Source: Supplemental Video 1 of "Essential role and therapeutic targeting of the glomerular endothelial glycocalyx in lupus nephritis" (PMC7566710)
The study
The authors use intravital multiphoton microscopy of the intact kidney in living, anaesthetised mice to study immune cells and the endothelial surface layer of the glomerulus in lupus nephritis.

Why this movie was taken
It is part of the basic description of the body's own T cells in the kidney of NZM.BAFFTg mice, a lupus-prone strain overexpressing the B cell factor BAFF. Antibodies were injected intravenously: anti-CD44 (Alexa 488, green) and anti-CD3 (Alexa 594, red); cells positive for both are taken as activated memory T cells. Alexa 594-albumin (red) labels the blood plasma; circulating red blood cells appear as dark objects within capillaries. Proximal tubule cells have non-specific green autofluorescence. This is a single-panel z-series, not a time-lapse: successive frames are different depths through a glomerulus and surrounding tissue (the methods give 1.5 µm steps for z-stacks). Scale bar 50 µm.

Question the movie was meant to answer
Where in the kidney tissue, if anywhere, are antibody-labelled cells found, and what do the plasma-filled vessels look like at different depths?

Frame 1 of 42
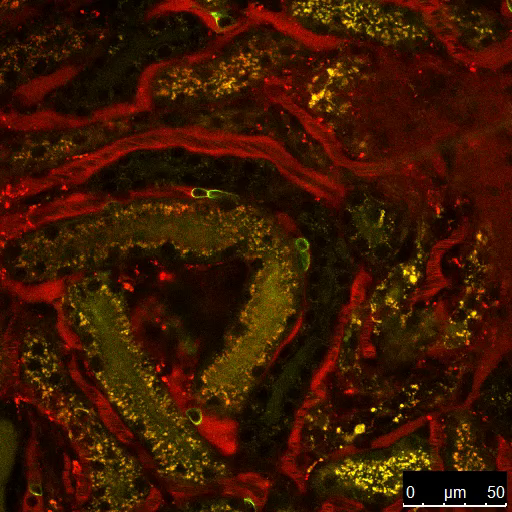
This is the living renal cortex of a lupus-prone mouse, where proximal tubules reclaim filtered solutes and protein and return solutes and water to the surrounding peritubular capillaries. Glomeruli filter the plasma upstream. BAFF excess sustains autoreactive B cells, and the immune disease that follows can draw T cells into the kidney. The stack asks where such cells sit; successive frames change depth, not time.

At this level the plane lies mostly among tubules, with no clear glomerular tuft. Albumin fills the capillaries between them, and dark streaks within the plasma are probably red cells smeared by flow during scanning, suggesting perfused vessels. Proximal tubule cells carry bright granules, probably autofluorescent lysosomes, some perhaps holding endocytosed albumin; their nuclei are dark discs. Darker neighbouring tubules are probably distal segments. The dim triangular space framed by proximal tubule may be the edge of a renal corpuscle, which deeper planes can test.

Several cells show CD44 as thin surface rims around dark interiors, singly or in pairs, in or against peritubular capillaries. Their position fits leukocytes held at the vessel wall, but one plane cannot separate adherent from passing or extravasated cells. CD3 shares its channel with albumin, so I cannot confirm that they are T cells here.

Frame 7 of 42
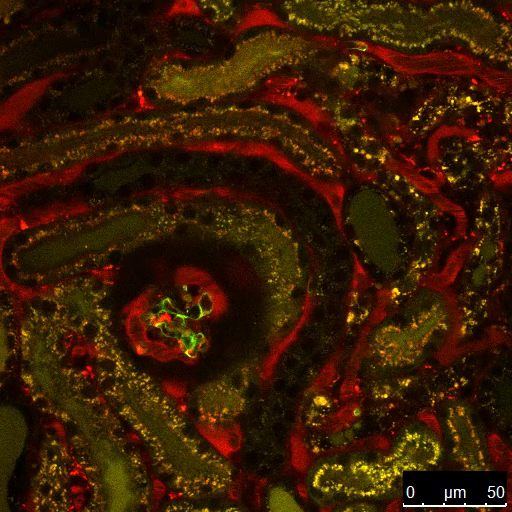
Nine micrometres deeper, the plane enters the top of a glomerulus, confirming that the triangular space belonged to a renal corpuscle. Albumin fills the outer capillary loops but not the surrounding dark Bowman's space, so the filtration barrier is holding back most of the albumin here; small leaks could go undetected.

CD44 now marks the tuft's interior as a connected mesh of thin outlines around dark cell-sized bodies, emerging over several planes between and along the loops. This could be leukocytes packed in capillaries or the mesangial core, but the branching continuity also fits resident mesangial or endothelial cells, or trapped antibody. Bright red-channel patches beside it might be CD3 or concentrated albumin, so T cell identity remains open.

The peritubular CD44 cells pass out of the plane. One beside the large vessel kept its place through successive sections as its profile shrank to a cap, which favours a held cell over one carried by flow.

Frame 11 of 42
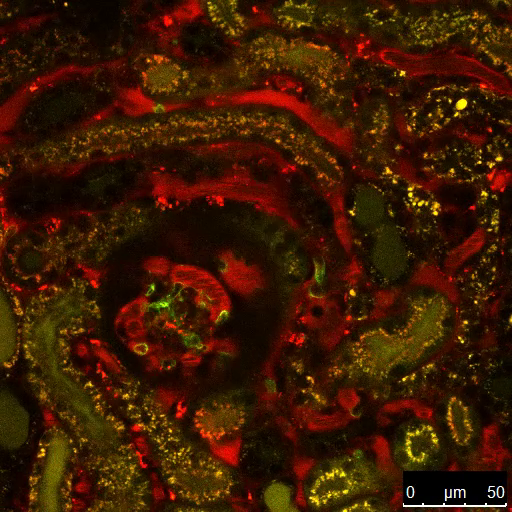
Six micrometres deeper, CD44 in the tuft resolves partly into individual cells, which strengthens the case that leukocytes contribute to the mesh seen above. One closed rim, about 7 µm across, stays at the tuft's edge through successive planes, as expected for a lymphocyte-sized cell held in place. Another CD44 cell appears as a cap against the outer wall of a wide loop. The branched central remnant still fits mesangium or clustered cells. The edge cell's rim carries both channels, making it a candidate CD44/CD3 double-positive cell, although surrounding albumin could supply the red-channel part. It also encloses red-channel granules brighter than the plasma beside it, so it has probably taken up label, which weakens the CD3 reading.

Plasma streaks cross the loops, so blood probably still flows past these cells. A second lobe enters the section, while Bowman's space stays dark.

Outside the capsule, CD44 cells, one of them elongated, lie in or along periglomerular and peritubular capillaries. The nearby clusters of red-channel granules lack CD44 rims; they are probably albumin taken up by interstitial phagocytes rather than T cells.

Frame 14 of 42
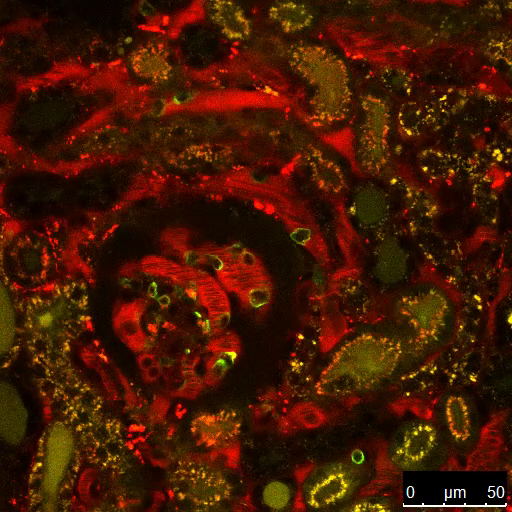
Four and a half micrometres deeper, the second glomerular lobe opens as a wide perfused loop, with CD44 cells along its edge. One crescent-shaped cell keeps its place through all four planes and a larger rim, about 10 µm across, persists through the last two. Their outlines stay intact while red cells smear into streaks beside them, so they are probably held or slow at the wall rather than carried in the stream.

The tuft's centre, by contrast, opens as a dim zone about 30 µm wide with no plasma-filled, streaked channel, so blood is probably not flowing through this segment; expanded mesangium or blocked capillaries would both fit. Its CD44 mesh gives way to separate rings and short fragments, favouring clustered cells. Dark bodies without clear CD44 rims also sit in the tuft, perhaps CD44-low leukocytes or endothelial nuclei.

At the tuft's margin, one CD44 cell carries a two-channel patch brighter than adjacent plasma, making it a stronger CD3 candidate, unless it holds internalised label. By contrast, a 6 µm cell beside a tubule shows CD44 without evident CD3. In a peritubular vessel, a second CD44 cell joins the persistent one where the plasma column narrows.

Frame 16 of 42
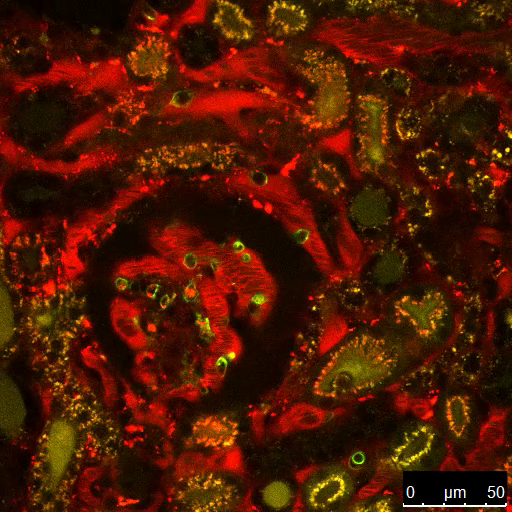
Three micrometres deeper, CD44 cells remain along perfused loops of both lobes, most keeping their places from plane to plane. In the second lobe, the large rim closes to a cap beside a dark body, while a faint outline at the cleft between lobes opens into a full ring. Such graded profiles suggest cells held or very slow at the wall, with red-cell streaks passing beside them.

Under the upper loop, CD44 rings form a row along the border of the dim, streak-free core, and some now enclose red-channel signal. The brightest of that signal exceeds the plasma in neighbouring loops, which favours leukocytes that have internalised label over small plasma-filled capillaries. In the study's companion time-lapse, CD44-rimmed glomerular cells also carry red-channel granules.

The two-channel patch at the tuft's margin now looks like a small body abutting a CD44 crescent, weakening my earlier assignment of it to that cell as CD3.

Outside the capsule, another CD44 rim opens in a periglomerular vessel, and the cell beside the tubule persists without evident CD3. Bowman's space stays dark, with no CD44 cells visible there.

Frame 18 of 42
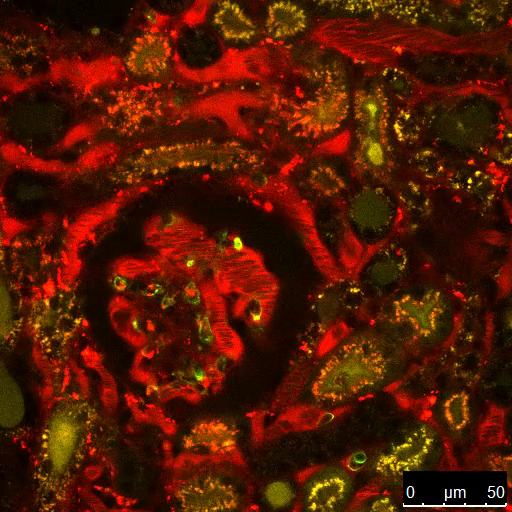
Three micrometres deeper, the glomerular loops show two kinds of CD44 cell: some held, and one probably travelling. In the second lobe, a flattened outline lies in the plasma stream in only one intervening plane, as expected for a cell carried by flow while being scanned. By contrast, the ring at the cleft between lobes shrinks in place to a small cap, as a stationary cell would when sectioned toward its pole.

The dark body in the second lobe now has a CD44 rim and a compact two-channel spot at one end, so I should not have treated it as unlabelled. That spot and the cell condensing at the loop's outer edge are CD3 candidates, though internalised label or nearby albumin could contribute.

CD44 rings enclosing red-channel signal persist around the dim core, where no streaked channel opens, in keeping with label-laden cells at the edge of a poorly perfused segment. Beside the tubule, the CD44 cell gains a faint two-channel outline along one side, perhaps a neighbouring cell or capillary. Bowman's space remains dark.

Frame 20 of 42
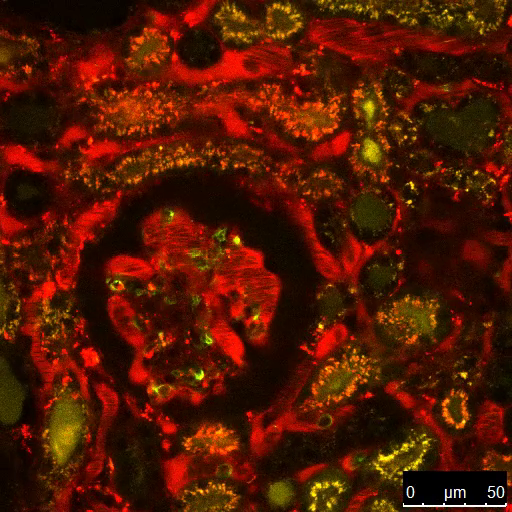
Three micrometres deeper, the glomerular lobes still hold CD44 cells against perfused loops, and most of the changes fit sectioning through stationary cells. In the second lobe, the rimmed dark body narrows and its two-channel spot dims, so the plane is probably leaving a held cell. The compact two-channel object on that lobe's outer edge shrinks in place to about 4 µm; it remains a CD3 candidate, but could be a cell's tip or a small labelled fragment. At the top of the upper loop, a CD44 cap strengthens in place beside a dark body on the outer wall, as a held cell entering the section would.

An angular CD44 profile strengthens at the second lobe's edge, and irregular CD44 patches emerge where the lobes meet. Their branching shape suggests mesangium or deformed leukocytes rather than free round cells.

Outside the capsule, the cell beside the tubule fades to a faint cap while a plasma-filled capillary opens directly against it, so it may lie in that capillary rather than in the interstitium. A peritubular cell rounds into a 7 µm ring and another ring appears in a vessel beneath the glomerulus. A dark body without a CD44 rim persists in a wide cortical vessel, perhaps a CD44-low leukocyte. Bowman's space remains dark.

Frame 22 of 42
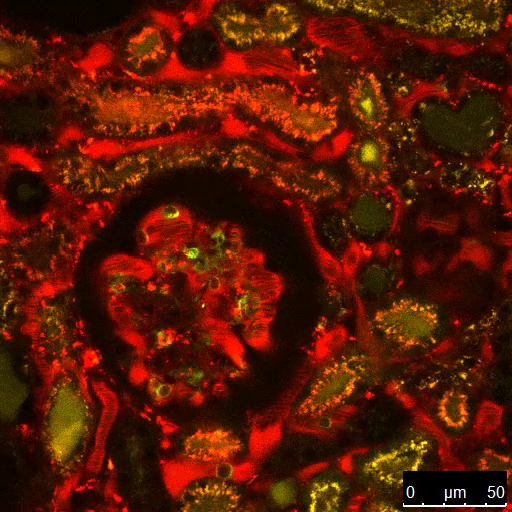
Three micrometres deeper, the plane crosses a new tier of CD44 cells in the same perfused loops, while others pass out of section. In the upper loop, the cap on the outer wall opens in place into a thick rim around a dark body, as a held cell sectioned toward its middle would. This loop is about 25 µm across, against capillaries of about 7 µm in control mice imaged in a similar way (PMC8765042), so it is probably dilated.

In the second lobe, the rimmed dark body is gone, and an irregular CD44 patch strengthens along the lobe's inner side. That position and shape fit mesangium or a deformed leukocyte. The two-channel object on the lobe's edge vanished within one plane, favouring a tip or fragment, though detachment is possible. A thin central ring enclosing red-channel signal could be a capillary or a cell.

A second glomerulus comes into section beside the first, its few loops filled with streaked plasma and still without clear CD44. Beneath the first, one peritubular cell contracts to a smaller ring while another sharpens to about 8 µm, both in place beside flow streaks, as held cells would. Bowman's space remains dark.

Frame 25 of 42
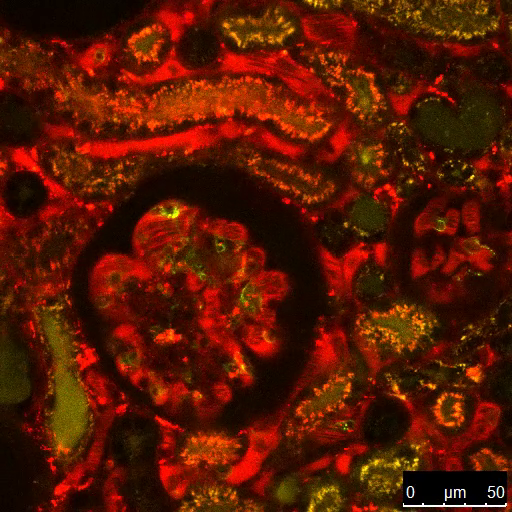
Four and a half micrometres deeper, the second glomerulus opens further and CD44 appears in it. Its albumin-filled loops carry flow streaks, and it now holds one roughly 7 µm ring against a loop and angular outlines between loops. CD44 labelling is therefore not peculiar to one tuft.

In the first glomerulus, the upper-loop cell stays against the outer wall through all four planes while red cells streak past, favouring a held cell. Its thick lumen-facing rim carries both channels, making it a CD3 candidate, though adjacent plasma could contribute. A thinner-rimmed profile on the loop's side wall passes out of section.

The brightest central CD44 patch fades within two planes, as a cell's edge or a small cluster would. Nearby, an angular outline encloses a red-channel spot, so cell and capillary remain possible. The second lobe's branching patch persists, still fitting mesangium or deformed leukocytes.

Outside the capsule, both peritubular rings beneath the tuft pass out of section. About 10 µm from one of them, bright CD44 specks appear and lie beside a small dark-centred outline, probably a different cell. A new ring appears in a cortical vessel. Bowman's space stays dark around the first tuft.

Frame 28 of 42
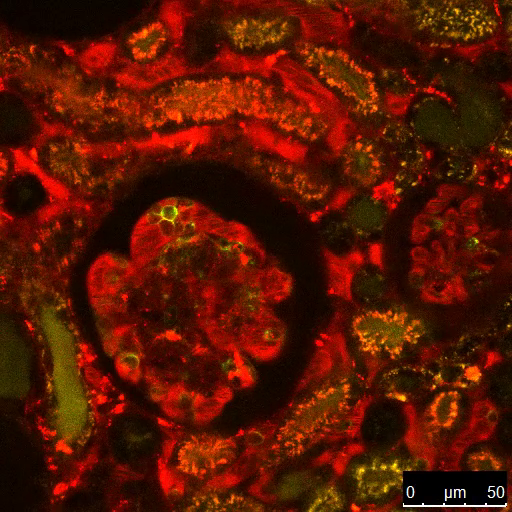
The glomerulus holds what looks like a small cluster of CD44 cells in its wide upper loop. Over 4.5 µm, the thick edge I assigned to one cell becomes star-shaped, then opens into a ring about 8 µm across, with spokes running along adjoining dark bodies. My single-cell reading now looks too simple: these are probably leukocytes in contact, although one cell with processes remains possible. The ring carries both channels away from the lumen-facing side too, strengthening the CD3 candidate, though surrounding plasma still contributes.

Cells elsewhere open gradually in place. A lower-left loop resolves a CD44 ring, and a vessel beneath the tuft shows a cap, then an arc, then a ring of about 8 µm, as held or very slow cells would. In the second lobe, a two-channel crescent brightens around a dark body, then thins, while the branching patch fades without resolving into a round cell.

The neighbouring tuft loses the ring in its upper loop to a faint patch, but a CD44 rim about 6 µm across sharpens in another loop, so its CD44 cells too sit at several levels. Bowman's space remains dark.

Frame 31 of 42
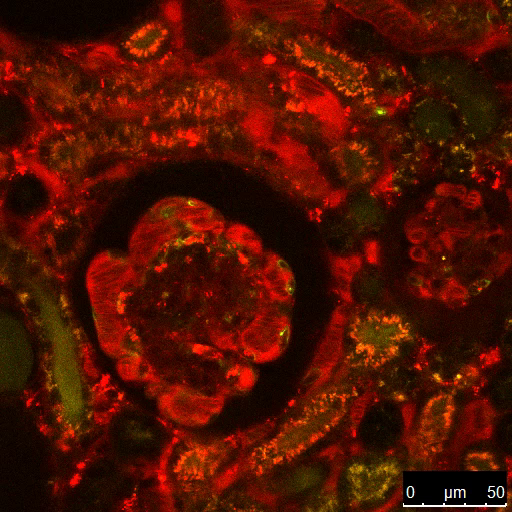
The cluster in the wide upper loop is passing out of section as a group of held cells would. Over 4.5 µm its spokes and adjoining dark bodies go first, then the 8 µm CD44 ring dims and shrinks in place to a faint cap while red cells streak past. That supports separate leukocytes in contact over one cell with processes. The lower-left loop's ring and the peritubular ring beneath the tuft also fade in place.

Perfusion is now clearly split: wide, streaked loops ring the tuft, while a central segment of about 2,500 µm², a third of its cross-section, shows no plasma-filled channel. Expanded mesangium, sclerosis or blocked capillaries would all fit.

CD44 now lies mainly at the walls of open, flowing loops. A two-channel speck at the upper loop's outer edge opens into a ring of only about 3 µm, small for a whole lymphocyte; it may be a cell's tip or a fragment. Along the right-hand loops, a small rim and bright caps sit against the outer wall. By contrast, CD44 on the upper loop's inner side forms a thin branching line bordering the dim core, favouring mesangium, endothelium or trapped label there.

A compact CD44 body appears beside a cortical tubule. Bowman's space remains dark.

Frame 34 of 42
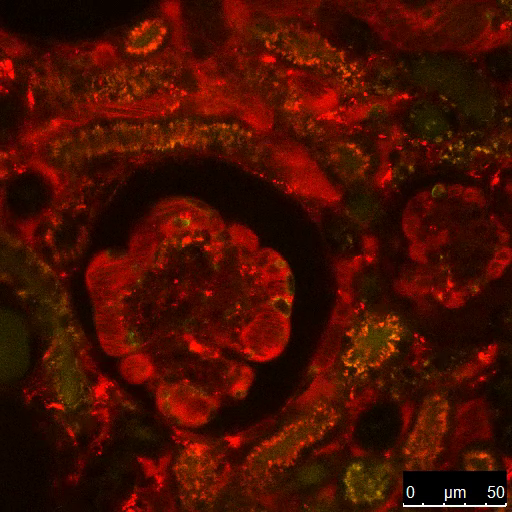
CD44 cells remain distributed singly along the outer walls of flowing glomerular loops. On the right-hand side, the small rim opens in place over two planes into a complete ring about 5 µm across carrying both channels, then collapses to a faint cap. That fits a small held cell, and its separate rim makes it a good CD3 candidate, although plasma still contributes. Just below, a dark body about 8 µm wide gains a patchy CD44 rim, while a flattened one stays along the wall; either could be a leukocyte or an endothelial nucleus.

The 3 µm ring in the upper loop vanishes quickly, favouring a tip or fragment, and a compact two-channel profile emerges deeper in that loop.

The compact body beside the cortical tubule expands to a rounded cap, then fades, revealing a lymphocyte-sized cell against a peritubular capillary, without evident CD3. The neighbouring glomerulus loses earlier CD44 profiles but gains a peripheral ring. Bowman's space remains dark.

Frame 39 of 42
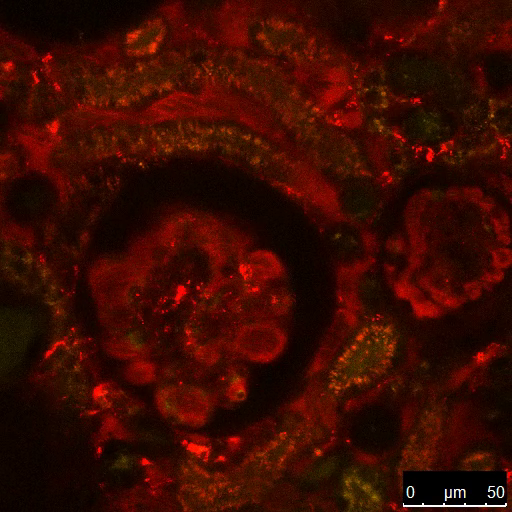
In this deeper 7.5 µm, most CD44 profiles leave the section, but one small cell at the lower lobe's edge persists. Its dark-centred ring, about 5 µm across, holds position through all six planes, too deep for a fragment and consistent with a held, elongated leukocyte. Its rim carries both channels, making it a CD3 candidate, though plasma or a cross-cut capillary could mimic it.

The right-hand rimmed body collapses within two to three planes, and the upper-loop profile soon fades. A CD44 patch in the left loop broadens, then blurs without forming a ring, so its identity stays open. Signal weakens with depth, so missing CD44 here does not prove absence.

The central segment still shows no streaked channel while the loops around it flow, so the perfusion defect extends through these planes too. Red-channel granules without CD44 rims gather there, probably label taken up by mesangial cells or phagocytes. Several loops show plasma brighter at the wall than centrally, perhaps because red cells concentrate midstream, although wall-bound label could contribute. The neighbouring glomerulus loses its peripheral ring but keeps albumin-filled loops. Bowman's space remains dark.

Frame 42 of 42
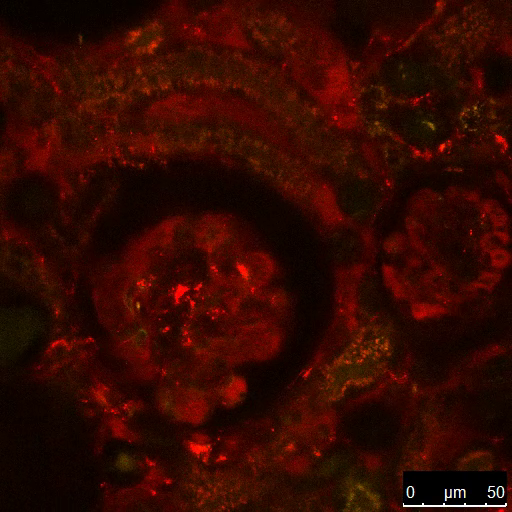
The last 4.5 µm show the glomerulus still holding CD44 cells in its left loops, so the deep tuft is not empty of them. The patch I described as blurring without forming a ring now opens into a small CD44 outline, about 6 µm across, favouring a cell over diffuse label. Above it, an elongated outline sharpens beside a compact two-channel spot. That spot is a CD3 candidate, but internalised label remains possible. The 5 µm cell at the lower lobe's edge shrinks in place to a faint dark remnant, as a held cell would.

A right-hand loop joins its neighbour into a longer streaked channel, showing continuous, flowing capillaries. Core granules persist through every plane, fitting label retained in mesangial cells or phagocytes.

Across the stack, CD44 cells lie mainly in or against glomerular and peritubular capillaries, many apparently held, with none seen in Bowman's space. The first tuft's peripheral loops flow while a central segment shows no sign of flow over many planes. CD3 identity remains provisional because albumin shares that channel.

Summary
Glomerular capillaries filter plasma into Bowman's space, tubules process the filtrate, and peritubular capillaries return reclaimed fluid to the blood. The stack samples this arrangement through about 61 µm of depth, so the frames carry no time course.

Tubules and peritubular vessels dominate frame 1, where CD44 cells already lie in or against capillaries. The tuft enters between frames 2 and 7 with a CD44 mesh, which partly resolves into separate cells in frames 11–18. Many of these shrink or open in place across planes beside streaked red cells, suggesting cells held at the wall; one caught in a single plane (frame 17) was probably moving. A second glomerulus is in section by frame 22 and shows CD44 by frame 25. In frames 25–31, several probable leukocytes cluster in a wide loop. From frame 31, CD44 lies mainly at loop walls, becoming sparse by frames 39–42, partly because signal weakens with depth.

Perfusion of the first tuft is uneven. Its peripheral loops are full of streaked plasma, but from about frame 14 to frame 38 a central segment, up to a third of the cross-section, shows no streaked channel and is probably without flow. Bowman's space stays dark, so the barrier shows no gross leak.

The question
The movie answers partly. CD44-labelled cells occur in both glomeruli and in the surrounding tissue, mostly in or against capillaries (frames 1, 14, 22 and 31), with none seen in Bowman's space. One beside a tubule (frames 12–20) looked interstitial at first, but a plasma-filled capillary opens against it by frame 18. Peritubular vessels appear as streaked channels between tubules. Glomerular vessels change from a loop cap (frame 7) to wide lobes (frames 14–22), then peripheral loops around an apparently unperfused core (frame 31), fading by frame 42.

T cell identity remains provisional: CD3 shares albumin's channel, the best double-positive candidates (frames 28, 33 and 39) lie in plasma, and some CD44 rings enclose red-channel signal that is probably internalised label (frame 16). In a related mouse study, almost all glomerular CD44 cells were CD3-positive (PMC8765042). Adhesion is inferred from successive planes, without tracking.

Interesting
1. The first tuft combines a core without visible flow (frames 14–38) with loops roughly 18–25 µm across (frames 22–34); the neighbour's are nearer 8–10 µm, and control mice in a related study about 7 µm (PMC8765042). Blood may be diverted into the remaining loops, or mesangial injury may have widened them. I am confident of the pattern, unsure of the cause. Line-scan flow measurements in lupus and control mice, followed by histology of the same glomeruli for sclerosis and thrombi, would test it.

2. Proximal tubules in one plane differ: some have granules rich in the albumin channel lining the lumen, others mainly autofluorescent granules (frames 14 and 22). Segments or nephrons may differ in albumin uptake. Confidence is moderate, because autofluorescence overlaps. Imaging before and after albumin injection, with segment markers, would test it.

3. The dim core holds CD44-negative granules (frames 31–42), and shallower planes show branching CD44 (frames 22–25). Mesangial cells or resident phagocytes may trap plasma protein or antibody. Confidence is low to moderate. Isotype controls, albumin-only injection, and mesangial and macrophage markers would separate these.

